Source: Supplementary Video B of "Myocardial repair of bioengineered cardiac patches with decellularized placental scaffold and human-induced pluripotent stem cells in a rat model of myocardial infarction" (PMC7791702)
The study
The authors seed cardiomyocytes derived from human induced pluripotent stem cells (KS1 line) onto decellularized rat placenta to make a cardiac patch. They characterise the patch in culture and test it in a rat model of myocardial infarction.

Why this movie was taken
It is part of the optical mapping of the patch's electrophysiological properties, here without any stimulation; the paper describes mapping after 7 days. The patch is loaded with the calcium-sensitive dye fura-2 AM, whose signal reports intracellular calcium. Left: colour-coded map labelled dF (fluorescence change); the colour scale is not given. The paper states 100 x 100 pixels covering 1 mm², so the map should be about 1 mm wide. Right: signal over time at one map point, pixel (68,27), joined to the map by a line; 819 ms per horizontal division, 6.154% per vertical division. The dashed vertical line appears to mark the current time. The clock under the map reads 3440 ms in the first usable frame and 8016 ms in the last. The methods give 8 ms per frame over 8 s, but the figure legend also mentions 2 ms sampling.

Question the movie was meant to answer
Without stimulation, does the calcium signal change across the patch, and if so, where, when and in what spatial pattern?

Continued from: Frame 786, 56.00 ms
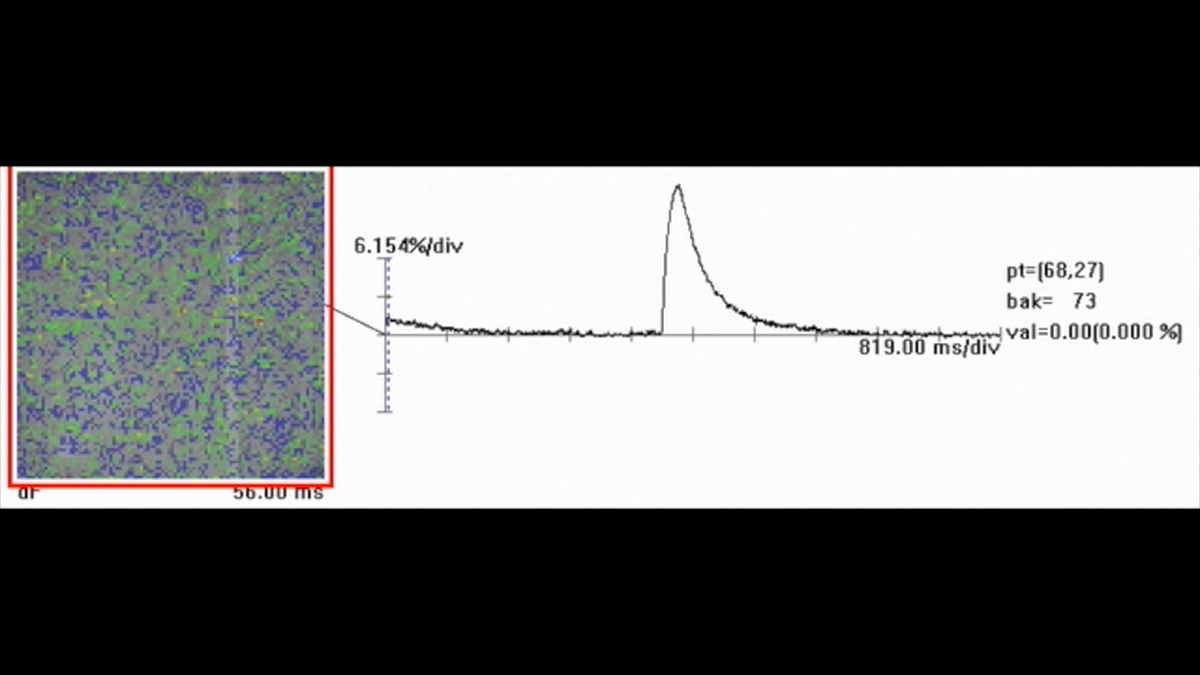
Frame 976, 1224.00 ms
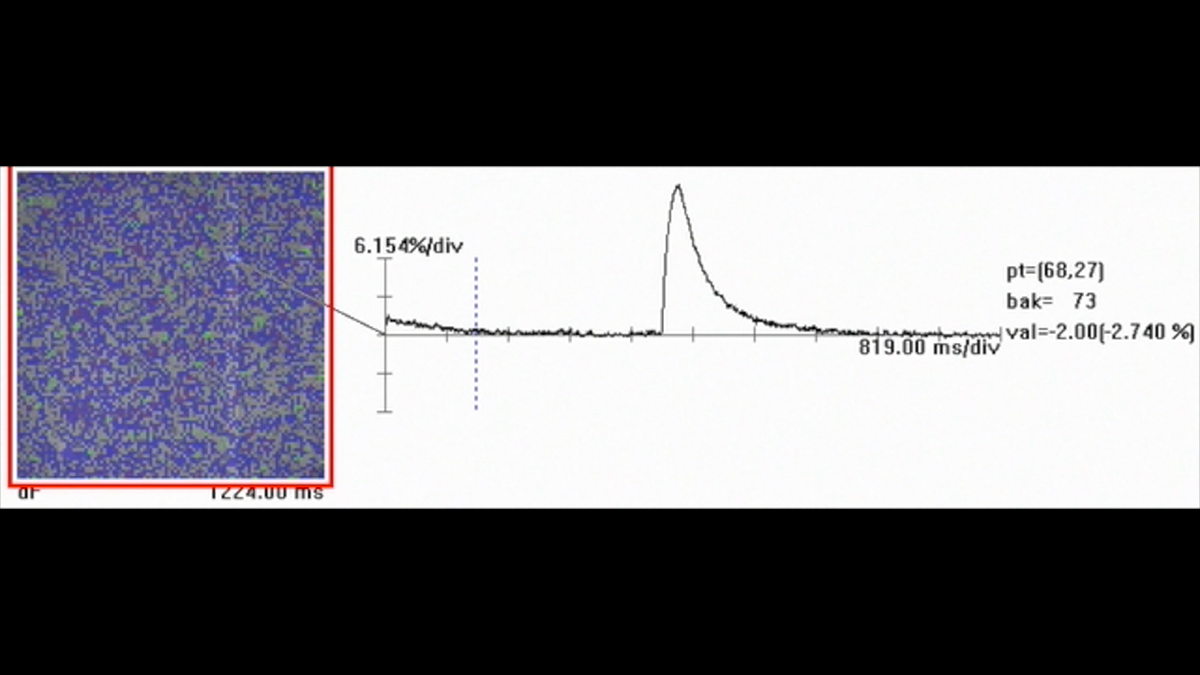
The cardiomyocytes settle into full diastole together over this 1.2 s, and the map now shows directly that the raised opening signal fades across the whole millimetre. Higher-signal pixels thin out most between 56 and 424 ms, then low-signal pixels gradually take over. The selected point's trace falls smoothly from about 2.5% to 0.5%.

This slowing, shared decline is what SERCA and the sodium-calcium exchanger would produce while removing the last calcium from an earlier, unseen beat. Its time course resembles the recorded transient's final tail. Settling illumination could also fade everywhere at once, however, so the map does not settle the cause.

No recovery front appears. A slightly brighter band in the middle at 1004 ms is gone by 1224 ms, so it is probably noise, not local calcium release. The live reading scatters from 4.11% to -4.11% without a steady fall, so it only weakly supports my idea that its zero was set on a raised signal.

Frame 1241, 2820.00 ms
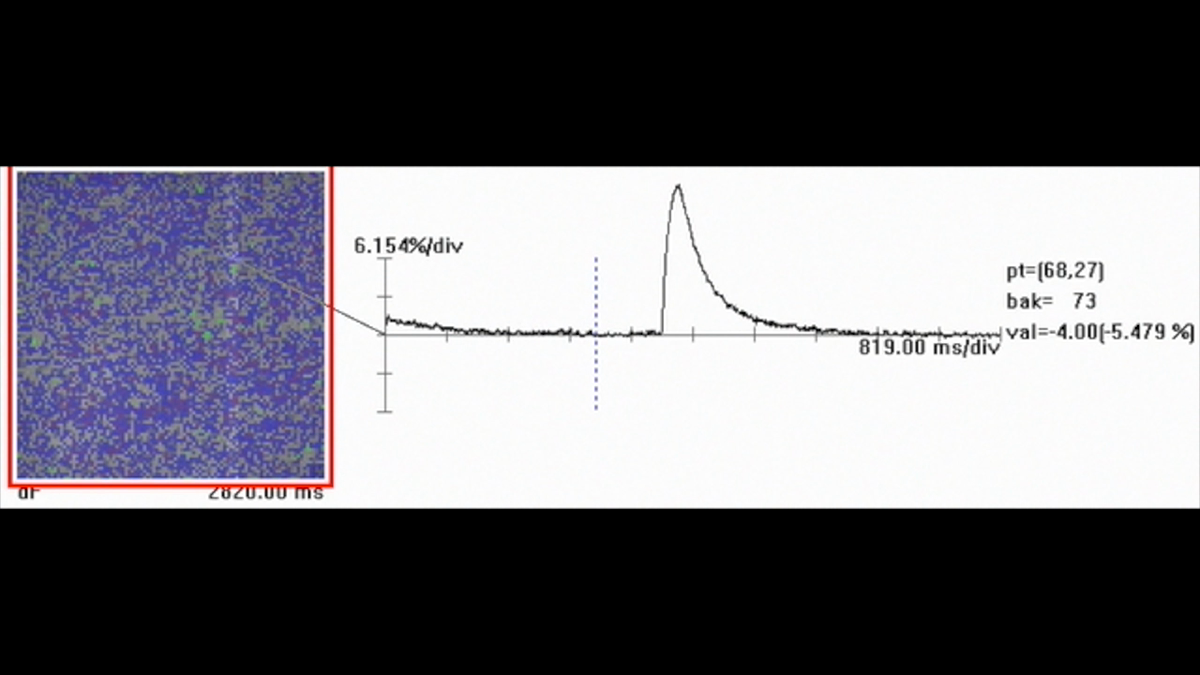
The cardiomyocytes stay in diastole across the whole mapped millimetre for these 1.6 s. The selected point's trace loses its last 0.5% or so and lies flat at 2820 ms, still nearly 900 ms before the upstroke. No gradual calcium rise appears ahead of the beat, so whatever sets its timing does not visibly raise resting calcium at this sensitivity. Slow pacemaker depolarisation remains possible, because fura-2 does not report voltage.

Small clusters of higher signal keep appearing in different places without persisting. The one near the centre at 2820 ms was absent about 290 ms earlier, and I saw no coherent active region at 3440 ms. It is therefore probably noise rather than a developing focus, which makes the similar cluster at 8176 ms easier to dismiss too.

The live readings scatter widely, from about -8% to +5%, while the trace is flat, so no single one means much. Their average is about -1.4%, against about zero in the first half second, which modestly supports the idea that zero was set while the opening signal was still raised.

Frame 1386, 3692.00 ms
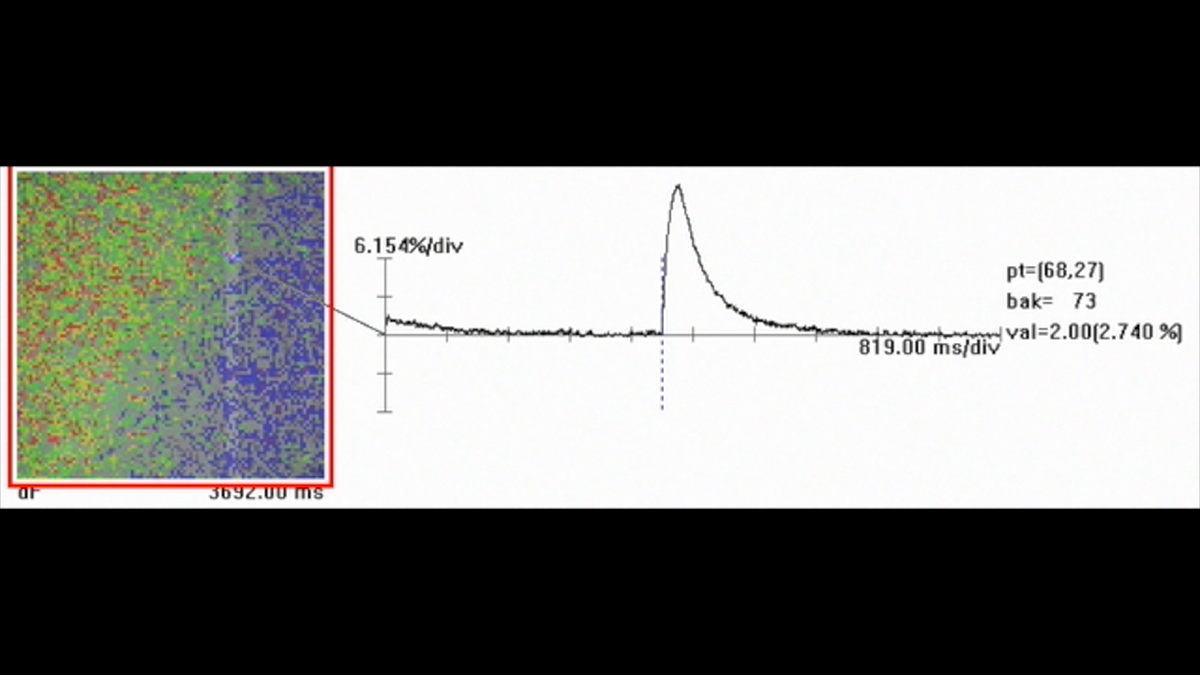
The cardiomyocytes go from diastole to an excitation wave caught mid-crossing. The tissue is quiet through 3544 ms with no precursor. By 3692 ms roughly the left two-thirds is active, most strongly toward the left margin, while the right margin is still at rest. The selected point lies near the boundary and reads 2.74%, the foot of its upstroke. This is the same beat on replay, now sampled earlier in its rise.

The gradient, with the right margin filling in by 3736-3808 ms, shows activation running left to right. That margin's lag is therefore mainly delay, and direction is no longer unknown as I had said. The opposite upper corner is already active, so it was not late. The front is oblique, farther along above than below, though a detector strip may sharpen it above.

An action potential passing through gap junctions is the likely carrier. No region had visibly fired at 3660 ms, so about 0.6 mm in 32 ms suggests 20 mm/s or more. A focus at the left margin or entry from outside remains possible.

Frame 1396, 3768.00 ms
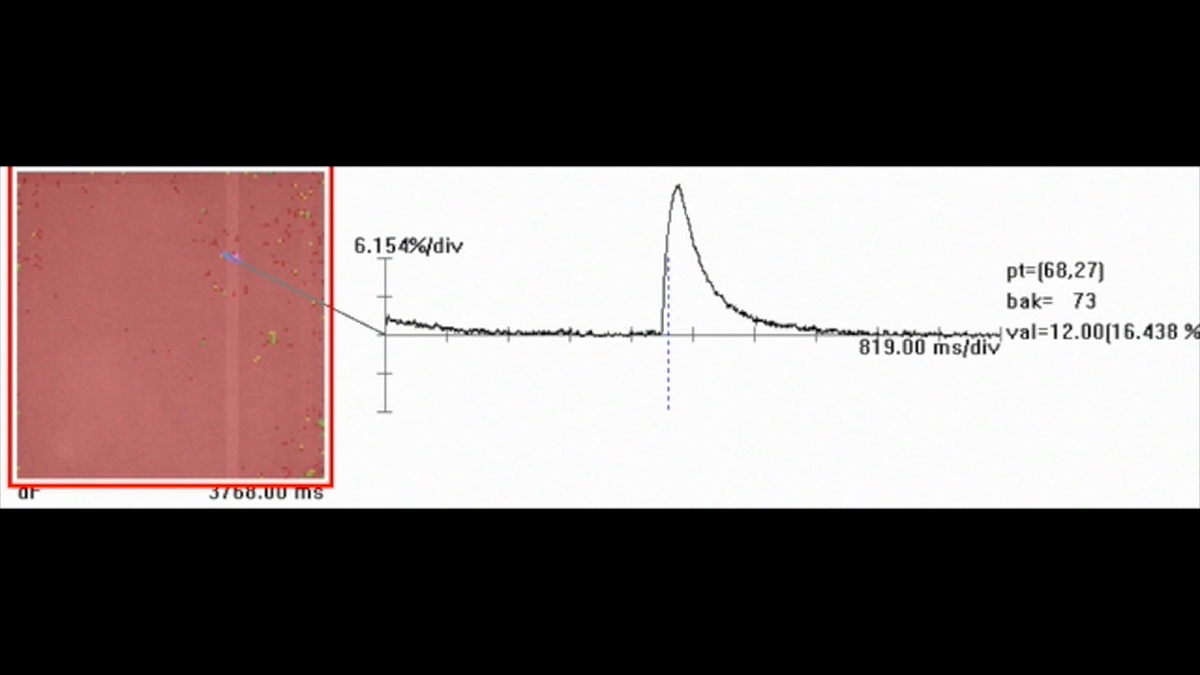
The excitation wave finishes crossing the mapped millimetre, and the right-hand cardiomyocytes, still at rest at 3692 ms, join the same beat. By 3768 ms nearly every pixel is at a high level, and the stragglers are mostly scattered along the right margin. Because that margin catches up so completely, its earlier lag was mainly conduction delay, as I argued. The few remaining low pixels could be weak, poorly loaded or simply noisy.

The whole crossing takes less than 76 ms, since nothing had fired at 3660 ms and even the right margin was well into its rise at 3736 ms; it probably took 30 to 50 ms. That is short compared with each cell's rise of a little over 200 ms, so cells overlap in their upstrokes and the patch behaves almost as one unit. The selected point climbs from 2.74% to 16.44%, most of it by 3736 ms, then more slowly toward its peak of about 24%. That probably reflects strong early calcium entry and store release, then weakening release as removal begins.

Tissue around the point already looks uniform well below its peak, so the map probably saturates by about 16%, hiding amplitude differences.

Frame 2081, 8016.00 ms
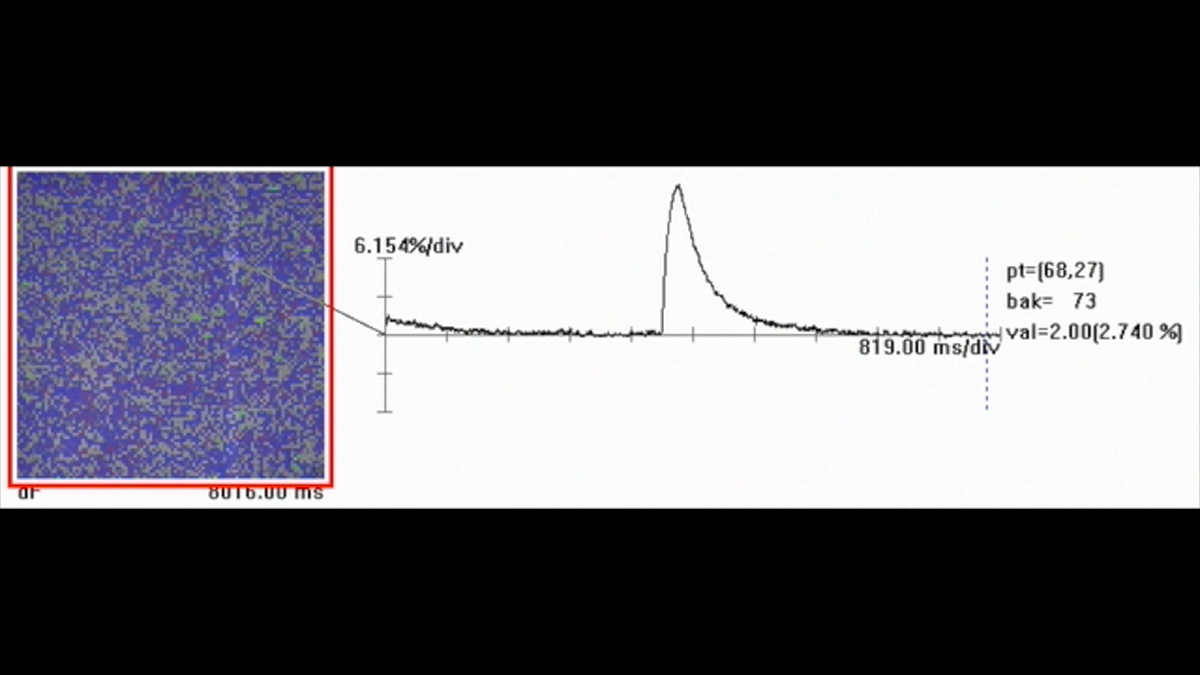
The cardiomyocytes complete the replayed beat: the whole mapped millimetre stays strongly active from 3840 to about 4000 ms, then clears calcium together and returns to diastole. The selected point's trace peaks near 3910 ms at about 24%, is down to half by about 4200 ms and to a tenth by about 4900 ms, then creeps to baseline around 6200 ms. As before, SERCA and the sodium-calcium exchanger are the likely agents.

Recovery does not retrace the activation wave. The signal drops out first in the upper left, where the resting fluorescence is dimmest, then as a mosaic everywhere, with no left-to-right order. Tissue that activated early on the left and late on the right fades together, because a delay of tens of milliseconds is small beside a decay lasting seconds, and ends at the same resting level.

No second rise or lingering active region follows, and the small brighter clusters in the resting tissue do not persist, so they are probably noise. The point's live reading in this rest scatters between about -7% and +2.74%; its value of +2.74% at 8016 ms lies within that noise, as would the 2.74% at 3692 ms. That reading alone could not mark the upstroke's foot; the trace and the map's activation boundary are the better evidence.

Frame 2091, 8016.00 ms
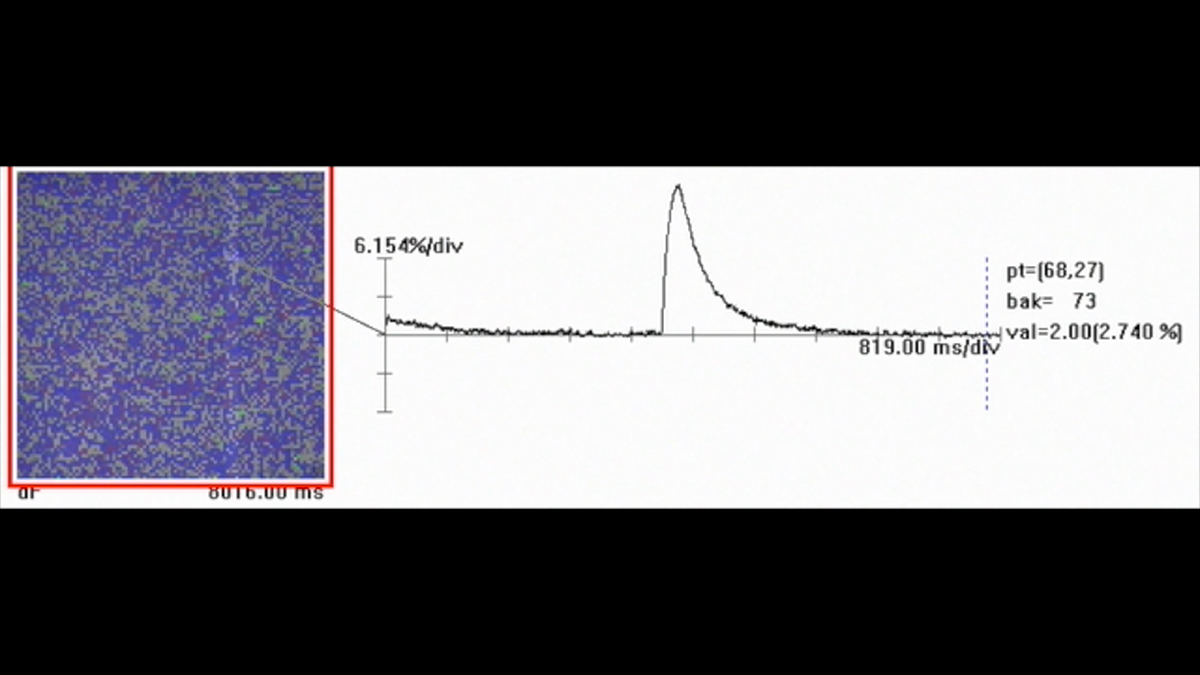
The cardiomyocytes show nothing new here: the clock stays at 8016 ms, and the map speckle, the selected point's trace and its 2.74% reading are all unchanged. Real diastole would still flicker from noise, so this is a held frame rather than further quiet time, and it adds nothing to the roughly 4.5 s pause after the upstroke.

The movie's answer therefore stands. Without stimulation, the patch fires one beat that crosses the mapped millimetre from left to right in less than 76 ms, probably 30 to 50 ms. The beat is probably carried by action potentials through gap junctions, and the tissue then clears its calcium together over about two seconds. Where the beat starts, and whether it recurs regularly, remain open. The declining signal at the start of the trace still only suggests an earlier beat, although its decay closely matches the tail of the recorded one.

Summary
The patch is a sheet of human iPSC-derived cardiomyocytes on decellularized placental matrix, with fura-2 reporting intracellular calcium. At the start (56 ms), signal is slightly raised across the mapped millimetre, then fades over one to two seconds; this is probably the tail of an earlier beat. The cells then rest in diastole, without a visible calcium precursor, until about 3660 ms. At 3692 ms a spontaneous wave is crossing from left to right; by 3736 ms even the right margin is rising steeply, and by 3768-3808 ms nearly all the tissue is strongly active. Action potentials passing through gap junctions, with calcium entry and store release in each cell, are the likely mechanism; in other human iPSC-cardiomyocytes, spontaneous transients need L-type entry, with contributions from ryanodine-receptor release and SERCA reuptake [PMC3069979]. The selected point peaks at about 24% near 3910 ms. The cells then clear calcium together, fast at first and then slowly, probably through SERCA and the sodium-calcium exchanger. The point nears baseline around 6200 ms, and no second beat follows before the recording ends. Later returns to early times are replay.

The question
Yes: without stimulation, calcium rises and falls across essentially the whole mapped millimetre, in one coordinated beat. The movie answers whether and when clearly: the tissue is quiet at 3440-3660 ms, active by 3692-3736 ms, recovering at 4100-4756 ms and at rest from about 6200 ms. It answers the spatial pattern partly. At 3692 ms the left is at about 8%, the selected point near 2-3% and the right margin still at rest, so activation runs left to right, slightly farther on above than below. That gradient does not follow the resting dye brightness, so it is timing and not loading, but it rests mainly on one map time. Recovery shows no front; where signal drops out first mostly mirrors dim resting fluorescence. The site of origin and the beating rate remain unknown.

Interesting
First, conduction looks slow. The crossing takes less than 76 ms and probably 30 to 50 ms, or about 20 to 35 mm/s, whereas paced control iPSC-cardiomyocyte monolayers conducted at about 90 to 115 mm/s [PMC7844414]. Immature or sparse coupling on the matrix could explain this, but an oblique front or a calcium rise lagging the voltage could distort the estimate. In the companion isoprenaline recording the sampled beats spread from the lower left corner instead, so the leading site may differ between recordings, if the field is the same. Confidence in the speed is moderate to low. Frame-by-frame activation maps, voltage dye and connexin-43 staining would test it.

Second, the transient is slow: about 215 ms from foot to peak, though half the rise takes under 60 ms, then a decay whose late time constant is about 0.7 s. The time course at the selected point is well supported; its cause is not. Immature SERCA or store function, low temperature or dye buffering could contribute. Controlled temperature, a lower-affinity dye, and caffeine or thapsigargin would separate them.

Third, the quiet of about 4.5 s after the upstroke and the raised opening signal suggest beats roughly 5 s apart. The opening signal decays with a time constant of nearly 0.8 s, close to the beat's own tail, which favours an earlier beat. Settling illumination could still mimic it, so confidence is moderate. Under isoprenaline the companion recording beats about every 0.83 s, so this type of patch can fire far faster; isoprenaline also speeds iPSC-derived pacemaker cells in other work [PMC8245366]. Minutes-long recordings, a cell-free dye control and a pacemaker-current (If) blocker such as ivabradine would help.

